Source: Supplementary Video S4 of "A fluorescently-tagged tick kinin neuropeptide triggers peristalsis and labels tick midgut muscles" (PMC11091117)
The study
The authors use a tick neuropeptide, kinin 8, tagged with the red dye tetramethylrhodamine (TMR-RK8), to locate the kinin receptor in the midgut of unfed adult female brown dog ticks (Rhipicephalus sanguineus) and to test what the peptide does to the organ. A tagged peptide of scrambled sequence is the control, shown in a separate movie.

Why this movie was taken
It is an example from the midgut activity assay. One dissected live midgut (a central stomach with several caeca) was incubated in 10 µM TMR-RK8 for 1 min, rinsed, and filmed in saline under a coverslip with a dissecting microscope. This is a single bright-field view, not fluorescence. Red is an overlay from the EthoVision tracking software, marking pixels that changed between one analysed image and the previous one; it is not the dye. Original recordings were 1 min at 30 frames/s, analysed at 7 samples/s; the playback speed of this file is not stated. The recorded field is about 4 × 3.5 mm; black side bars are padding.

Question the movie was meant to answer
Does the midgut move after this treatment, and if so where and in what way?

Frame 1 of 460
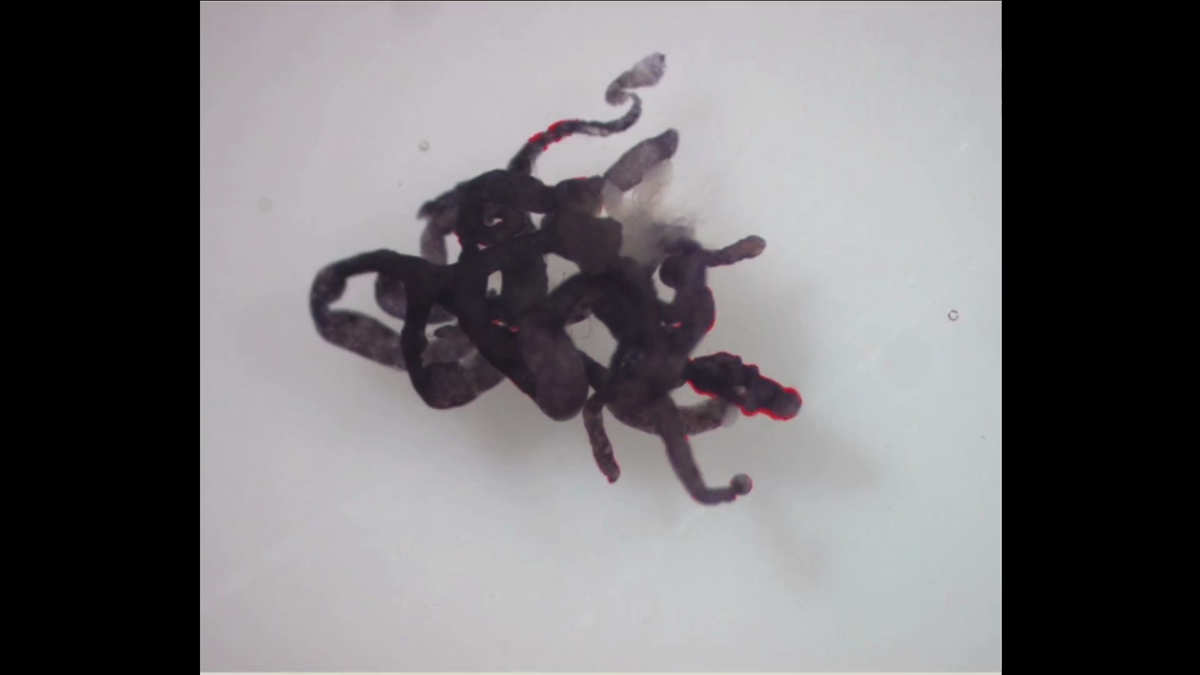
This tick midgut is a central stomach that branches into blind-ended caeca, seen here as dark looping tubes with several free tips. From other work, the wall is a single layer of epithelium on a basal lamina, wrapped in a thin mesh of circular and longitudinal visceral muscle. The tissue is unlabelled; the darkness is probably mostly haem-rich residue from the nymphal blood meal, held in the digestive cells and lumen. Contractions of the muscle mesh squeeze and mix these contents. Kinin receptors are G-protein-coupled and typically raise intracellular calcium, so a receptor on gut muscle could trigger contraction; the experiment asks whether the peptide makes this organ move.

The organ already appears active, but unevenly. One short caecum has a knobbly outline, as if ring-like constrictions alternate with bulges, and the tracking overlay traces nearly its whole edge. A long, slender caecum on the opposite side is marked near its base, while other tips and loops carry only thin traces and much of the organ carries none. This patchiness argues against drift of the whole gut and suggests local muscle activity, although one frame cannot separate contraction from a caecum being passively pulled. With no pre-peptide view, it also cannot show that kinin caused the movement.

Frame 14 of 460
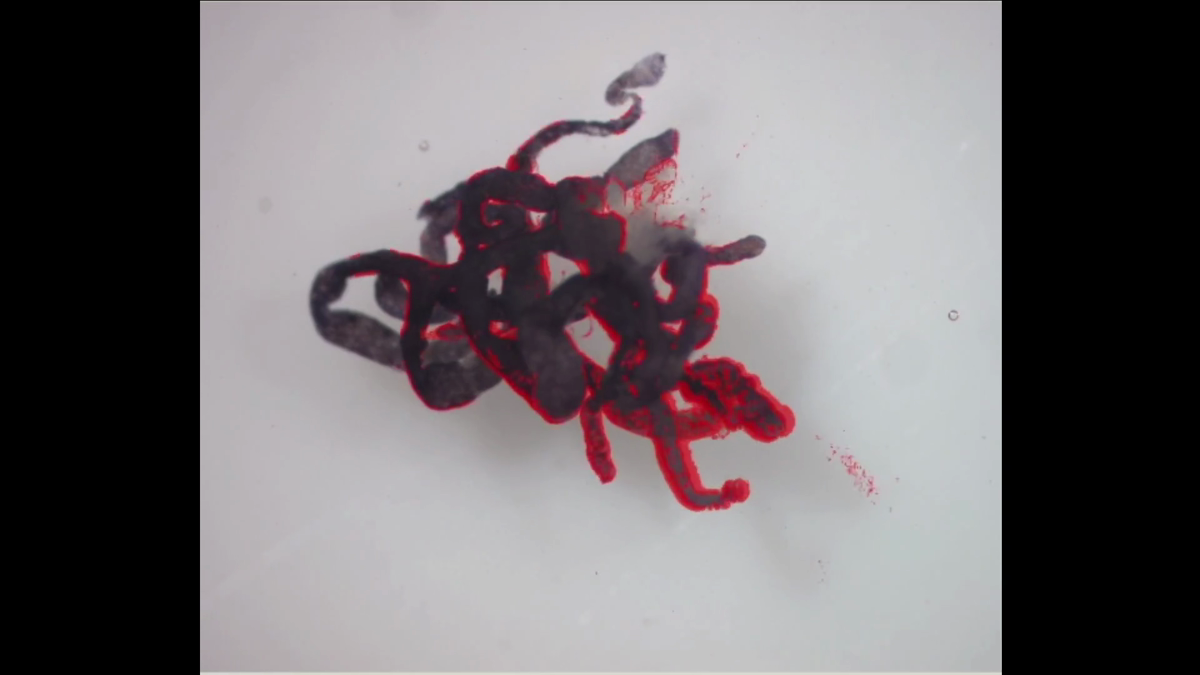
The midgut passes from a brief lull into a stronger bout of movement, so its activity is episodic. The knobbly caecum almost stops, then moves again from its tip. The neighbouring hooked caecum follows, and movement then reaches the adjoining branches and the central mass. The overlay reports change between samples, so its broadening means faster or wider movement, not accumulating peptide.

The knobbly caecum swings toward the hooked one, its tip travelling roughly 130 µm, and looks thicker, while the hooked caecum and the short one beside it shift the same way, toward the organ's centre. That shared direction suggests muscle shortening near their common base, with some branches simply towed. Active contraction is better supported in the adjacent curved loop, whose smooth outer edge gains a notch, probably a ring of circular muscle tightening. The far loop's outer bend and the slender caecum's tip barely move, which argues against drift of the whole preparation. Specks of change in the saline lie where the organ's blurred shadow brightens or darkens, so they probably mark the moving shadow rather than stirred fluid.

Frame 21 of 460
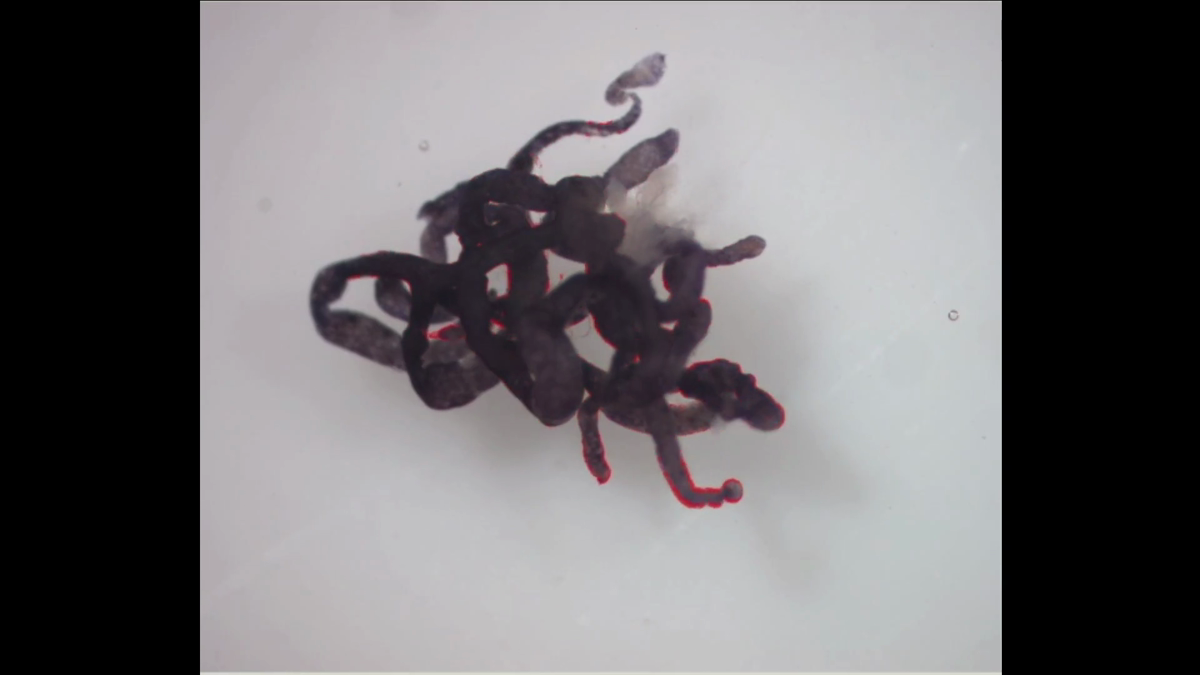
The strong bout subsides almost at once, and the midgut continues with smaller movements that shift from branch to branch. After a brief easing, the knobbly and hooked caeca move again, the knobbly tip already swinging part of the way back. The hooked shaft then nearly stops while the short caecum beside it is still moving, before both move together. By the end, only thin traces remain along their edges. This changing mix of partners argues that the branches are not simply towed together; muscle in different caeca is probably firing partly independently, with some pulling through the shared base.

The knobbly caecum and the hooked tip keep their scalloped outlines even as motion declines, which suggests sustained circular tone or fixed folds rather than a fast travelling wave. The curved loop's outer edge looks smoother again, consistent with its ring relaxing, though tilting could do the same. The slender caecum's shaft now also shows slight activity. The far loop is not inert either: its upper limb, kinked at first, flattens and sinks slightly while the outer bend keeps its place, probably a slow change of muscle tone in that limb.

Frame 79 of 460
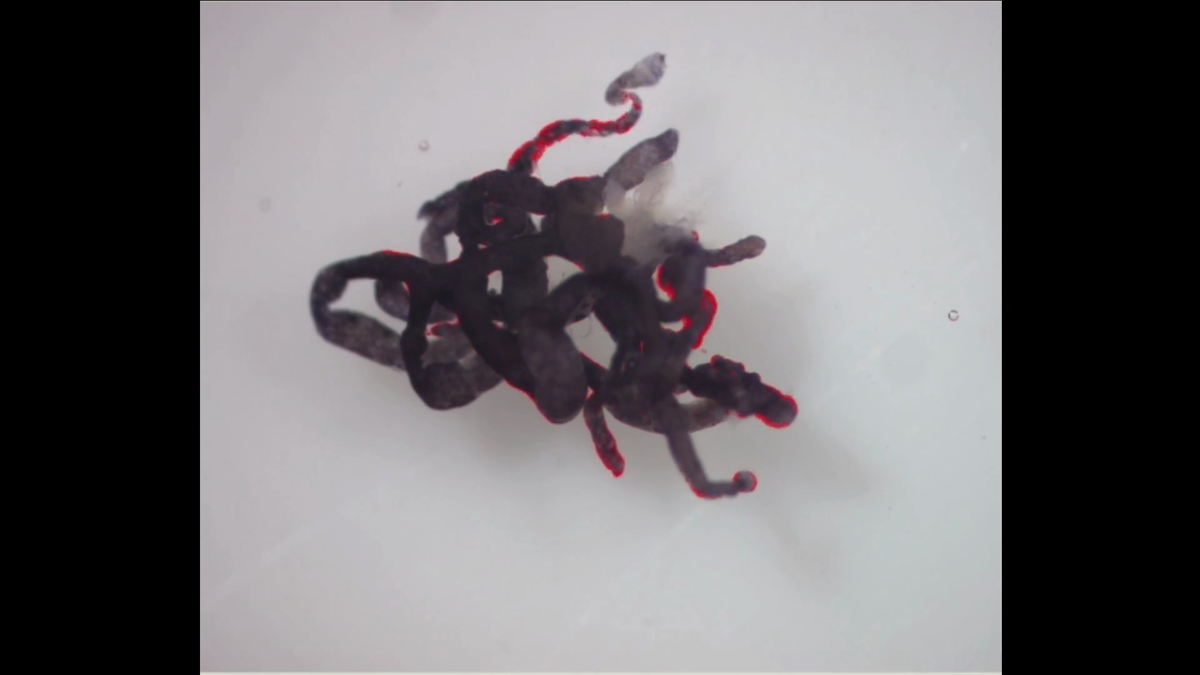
The midgut keeps working in separate bouts, and its knobbly caecum goes through two more inward strokes. First the knobbly, hooked and short caeca swing back outward, and the knobbly caecum looks longer, consistent with relaxation and elastic recoil after the earlier shortening. A small inward stroke follows near frame 43, during which the hooked caecum is still. A brief, organ-wide bout then jolts the central mass and the pale tissue beside it; that tissue is probably just tugged. Here the knobbly caecum swings outward and the hooked one turns the same way, toward it, so both probably pivot on their shared base. Near frame 76 the knobbly caecum thickens and strokes inward again, about as long after the second stroke as the second came after the first.

The slender caecum's shaft then becomes beaded, with change along both edges while its pale tip stays in place. A passive swing would displace the tip, so rings of circular muscle are probably tightening. In the curved loop, the inner face bulges with the knobbly stroke, then the lower part bows outward and its inner gap opens, with a pinch above the bulge. The hooked caecum's end now looks smoother, so its scallops were at least partly reversible tone rather than fixed folds.

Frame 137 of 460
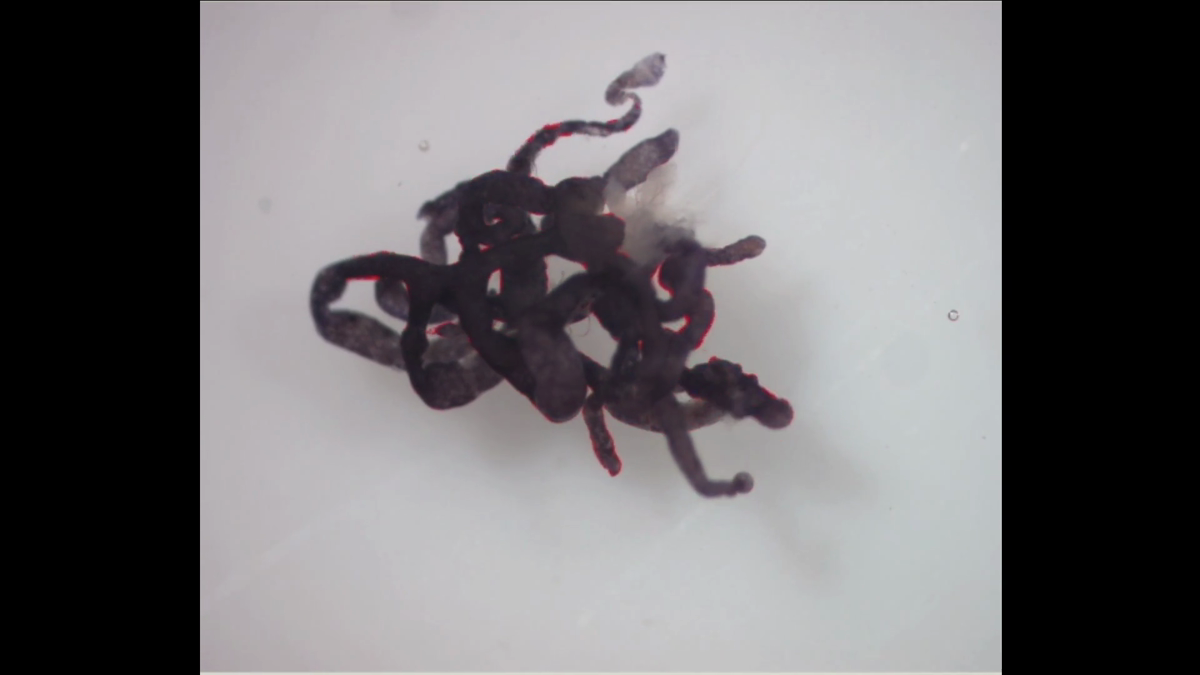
The midgut's movement now looks rhythmic rather than a single spasm: the knobbly caecum strokes inward near frames 104 and 130, so its strokes keep coming roughly 28 frames apart. Activity first concentrates in the knobbly caecum and the branch beneath it while the hooked caecum is nearly quiet. Slender caecum, central loops and hooked end then move together, perhaps through spreading excitation or pulling across the shared base. In the larger second stroke, change covers almost the whole knobbly caecum as it thickens and its tip travels over 100 µm, while the hooked caecum barely moves. The short caecum, which had drifted toward the hooked one, swings about 100 µm away from it in the same stroke, so the knobbly branch is not acting alone. It ends drawn slightly back from its most extended position.

The curved loop bulges and pinches again in place, its lower gap opening a few frames after each knobbly stroke, which suggests repeated circular constriction timed by a shared drive. The slender shaft's beading comes and goes, with pale stretches where dark contents were probably squeezed aside. The far loop's upper limb arches up and flattens again while its outer bend stays put, a slower movement than the knobbly strokes.

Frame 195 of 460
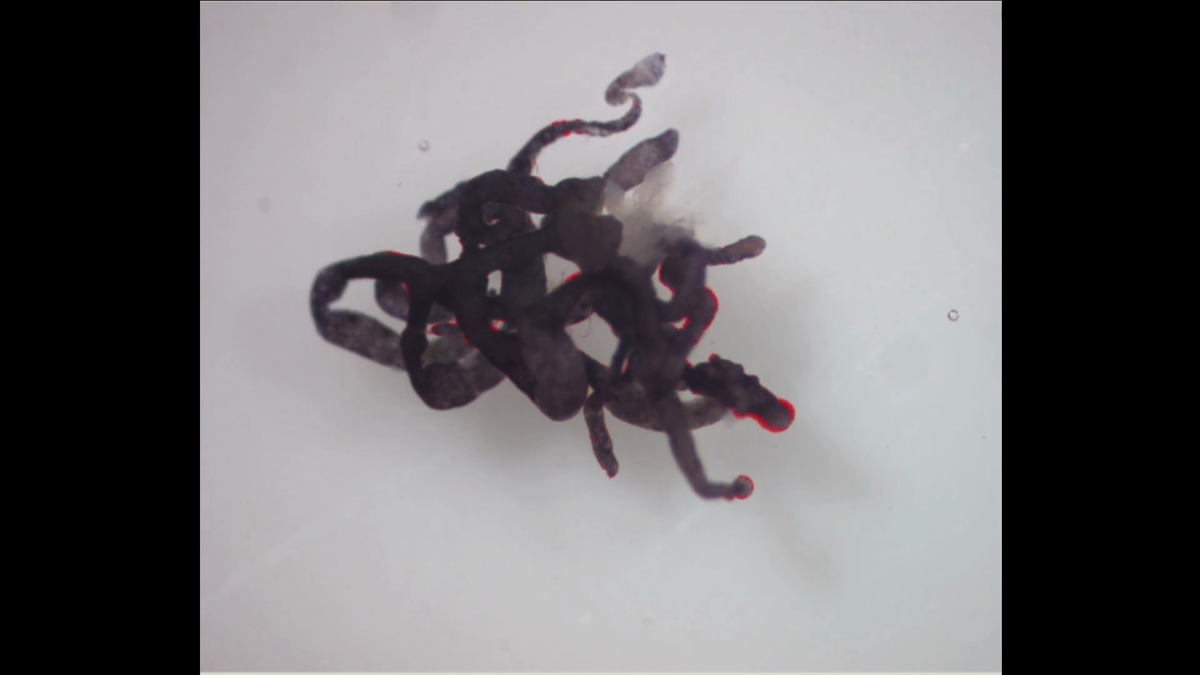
The midgut fires another strong, brief bout and then continues with smaller local movements, and its knobbly caecum keeps its rhythm, with inward strokes near frames 163 and 192 and no clear sign of tiring. The bout engages the whole knobbly caecum, the short caecum, the central branches and the slender caecum's base, yet the hooked caecum lying between two moving neighbours barely changes position. A jolt to the whole dish would not spare it, so the excitation or pull probably reaches only some branches. The curved loop bows outward just after the first stroke and its inner gap opens widely, again a few frames behind the knobbly caecum.

The short caecum makes a wide swing of its own, first toward the hooked caecum, then about 100 µm away and halfway back, more slowly than the knobbly strokes. The far loop's upper limb arches and flattens once more while the outer bend stays fixed, so that region is slow rather than inactive. The hooked end moves only slightly, late in the interval. The caeca end close to where they started, which suggests reversible contraction and recoil. Because the peptide was rinsed off before filming, lasting receptor signalling or an intrinsic muscle rhythm could each sustain this; only the control can separate them.

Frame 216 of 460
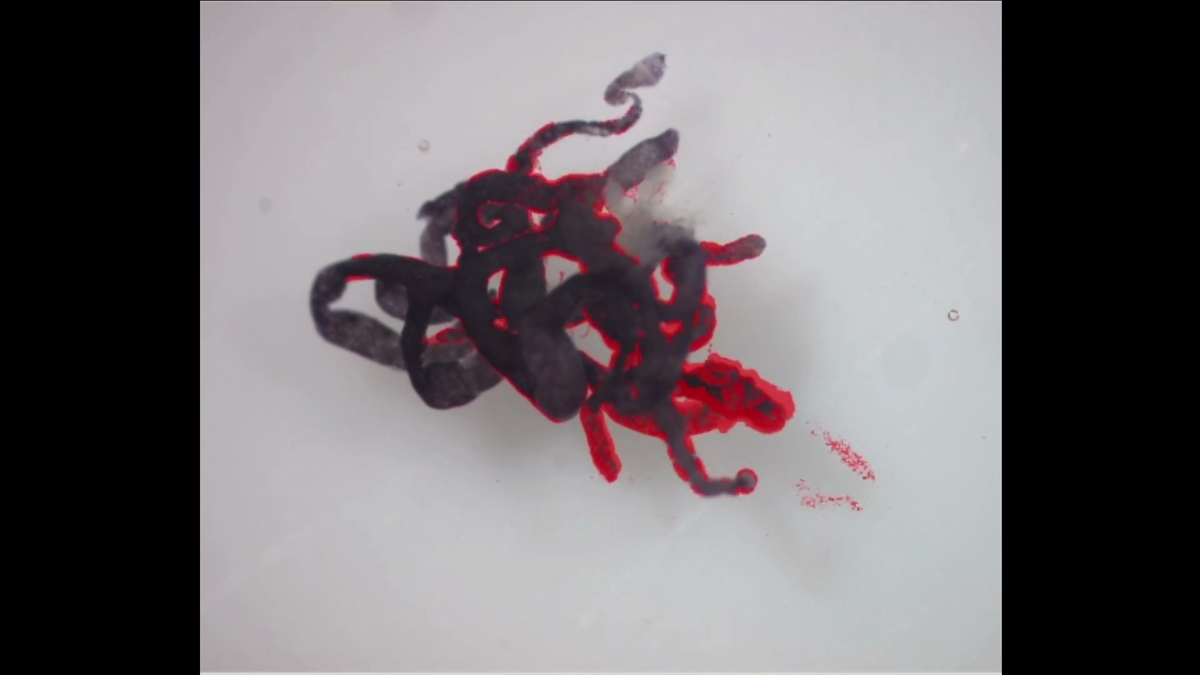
The midgut nearly falls quiet, then moves in two broad bouts close together, led by different caeca. Before the lull, the short caecum, slender shaft, curved loop and knobbly tip were active. In the first bout the hooked caecum makes its clearest movement so far: its distal arm and tip swing about 80 µm toward the knobbly caecum while the short caecum hardly shifts. Muscle in its bend probably shortens, although the knobbly caecum reaches outward the same way at that moment, so a pivot at the shared base could add to it.

The second bout is the start of a knobbly stroke, about as long after the last one as before. The knobbly caecum thickens and turns inward, the short caecum shifts toward the centre, and the hooked arm swings back from its raised position. Change covers almost the whole knobbly caecum and the branch beneath it, and the small caecum beside the pale tissue begins to shift as the curved loop's gap opens, probably pulled by the loop. The far loop and slender tip stay nearly still. Change in the saline returns as two streaks beyond the moving caeca, near their shadows, favouring shifting shadow over stirred fluid.

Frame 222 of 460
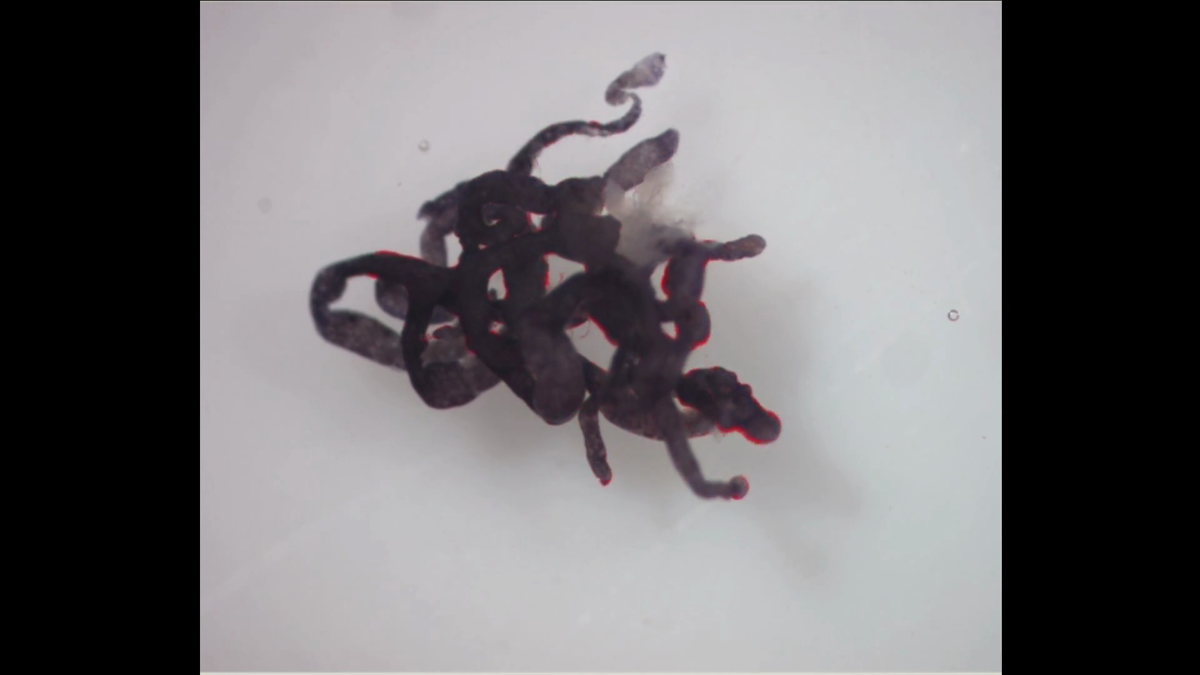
The second bout works out as one sustained pull rather than a spasm that stops. The knobbly caecum keeps swinging toward the hooked one, and the hooked and short caeca also shift slightly inward, so muscle near their shared base is probably shortening while the branches are towed. Local constriction adds to this: the knobbly caecum stays lumpy, with a rounded end beyond a narrower neck, and the curved loop keeps its pinch above a bulge. The pale tissue changes intermittently, as expected if tugged, while the far loop's outer bend hardly moves.

The overlay rises and falls across the whole organ while the caeca keep moving the same way, ending as traces on the knobbly, hooked and short caeca and the curved loop. Some brief "bouts" and "lulls" in my earlier notes may therefore reflect uneven sampling intervals. The lasting displacements and pinches remain the stronger evidence for muscle activity.

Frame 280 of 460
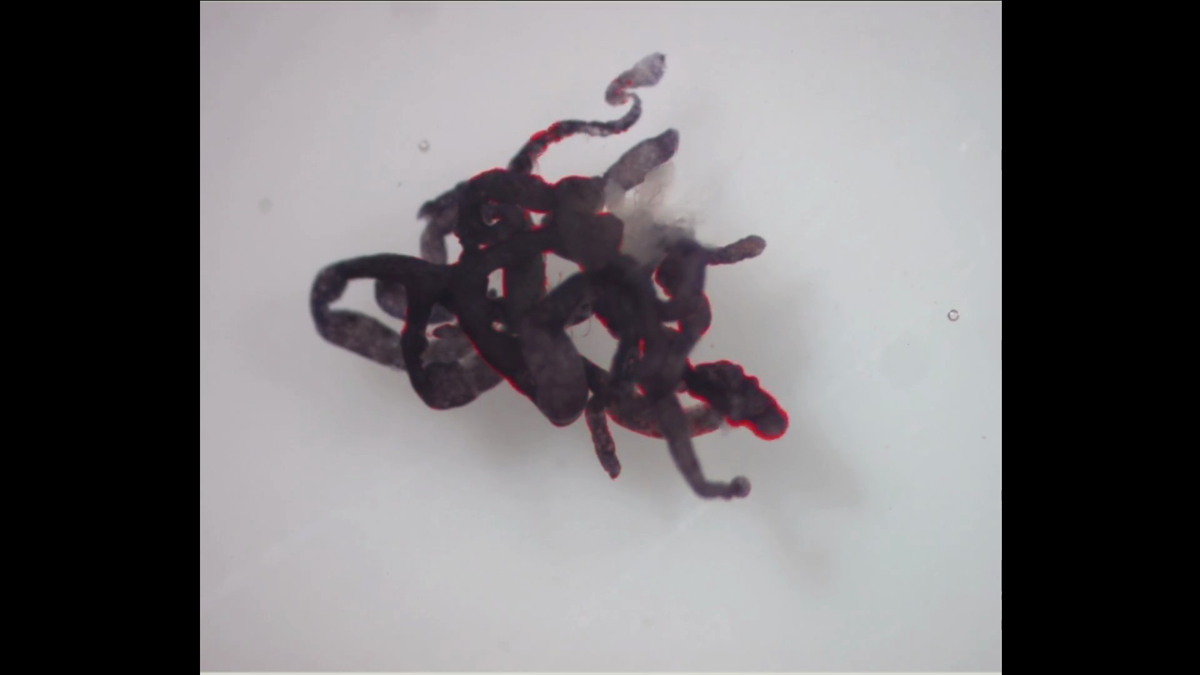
The knobbly caecum reverses its inward pull, lengthening and narrowing as it swings away from the hooked caecum. It then thickens and swings back, extends again, and ends thicker. Its inward peaks, at the start, near frame 251 and near frame 280, are again about 28 to 30 frames apart, so the earlier pull was one stroke of a steady rhythm. The rounds probably reflect longitudinal muscle shortening and letting go, with elastic recoil; tilting alone would less readily repeat the length and width changes together. The overlay is strong during both extension and shortening, so it cannot by itself identify contraction.

The short caecum shifts toward the hooked one, eases back slightly and shifts again, roughly in step with the knobbly caecum's thickening, which suggests shared drive or pulling through their base. The hooked tip hardly moves. The curved loop's inner face now bulges while its outer notch softens, probably as circular muscle redistributes its contents, and the slender shaft beads near its base while its tip stays put. The far loop's upper limb arches upward and then flattens within this interval, although its outer bend and the stubby caecum barely respond.

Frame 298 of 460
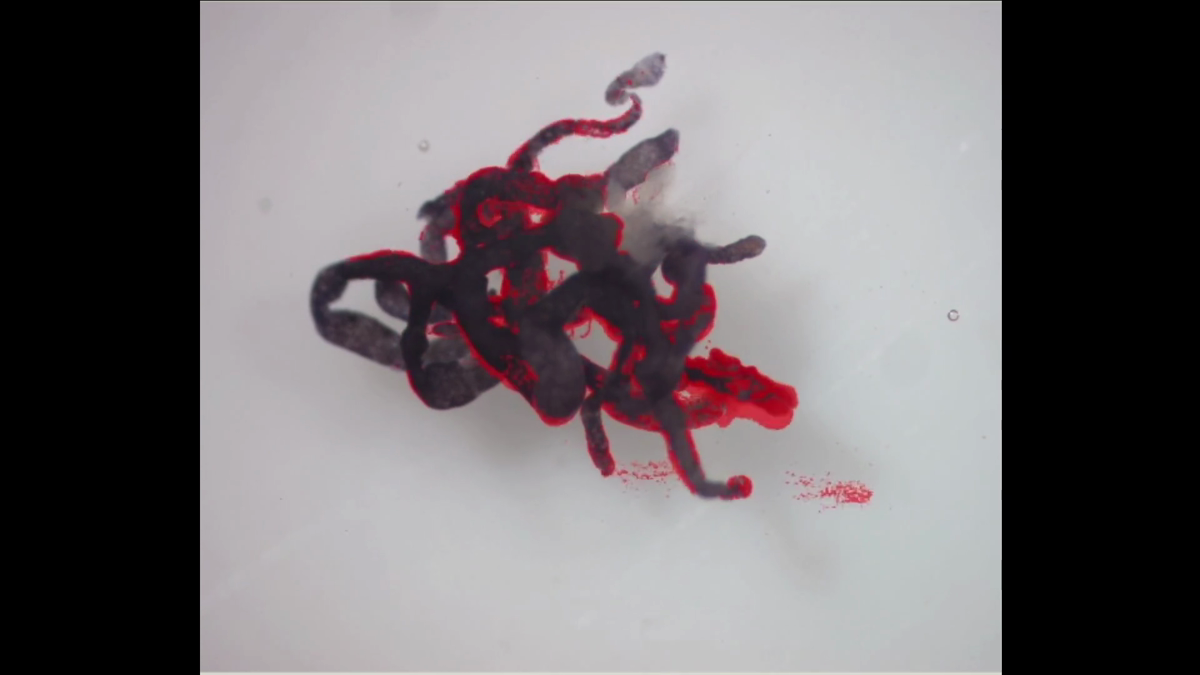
The knobbly caecum lets go again: it lengthens and narrows behind its rounded end, pauses near that shape, then swings farther from the hooked caecum. The broad marked strip on its hooked-facing side is mostly saline it has just vacated, so this surge in the overlay probably reports relaxation and recoil or a pull from the base, rather than a stronger squeeze.

The short caecum eases away from the hooked one over the same period, while the hooked tip hardly changes position. This repeats the earlier pairing and favours shared drive or mechanical coupling at the base. In the curved loop, the inner bulge recedes as the outer one fills, probably because circular muscle shifts contents within the wall's fixed volume. The slender shaft is active on both edges while its pale tip stays put.

The far loop's outer bend and the stubby caecum remain still, arguing against whole-dish drift. Streaks in the saline return near the caeca's shadows, again favouring shadow movement.

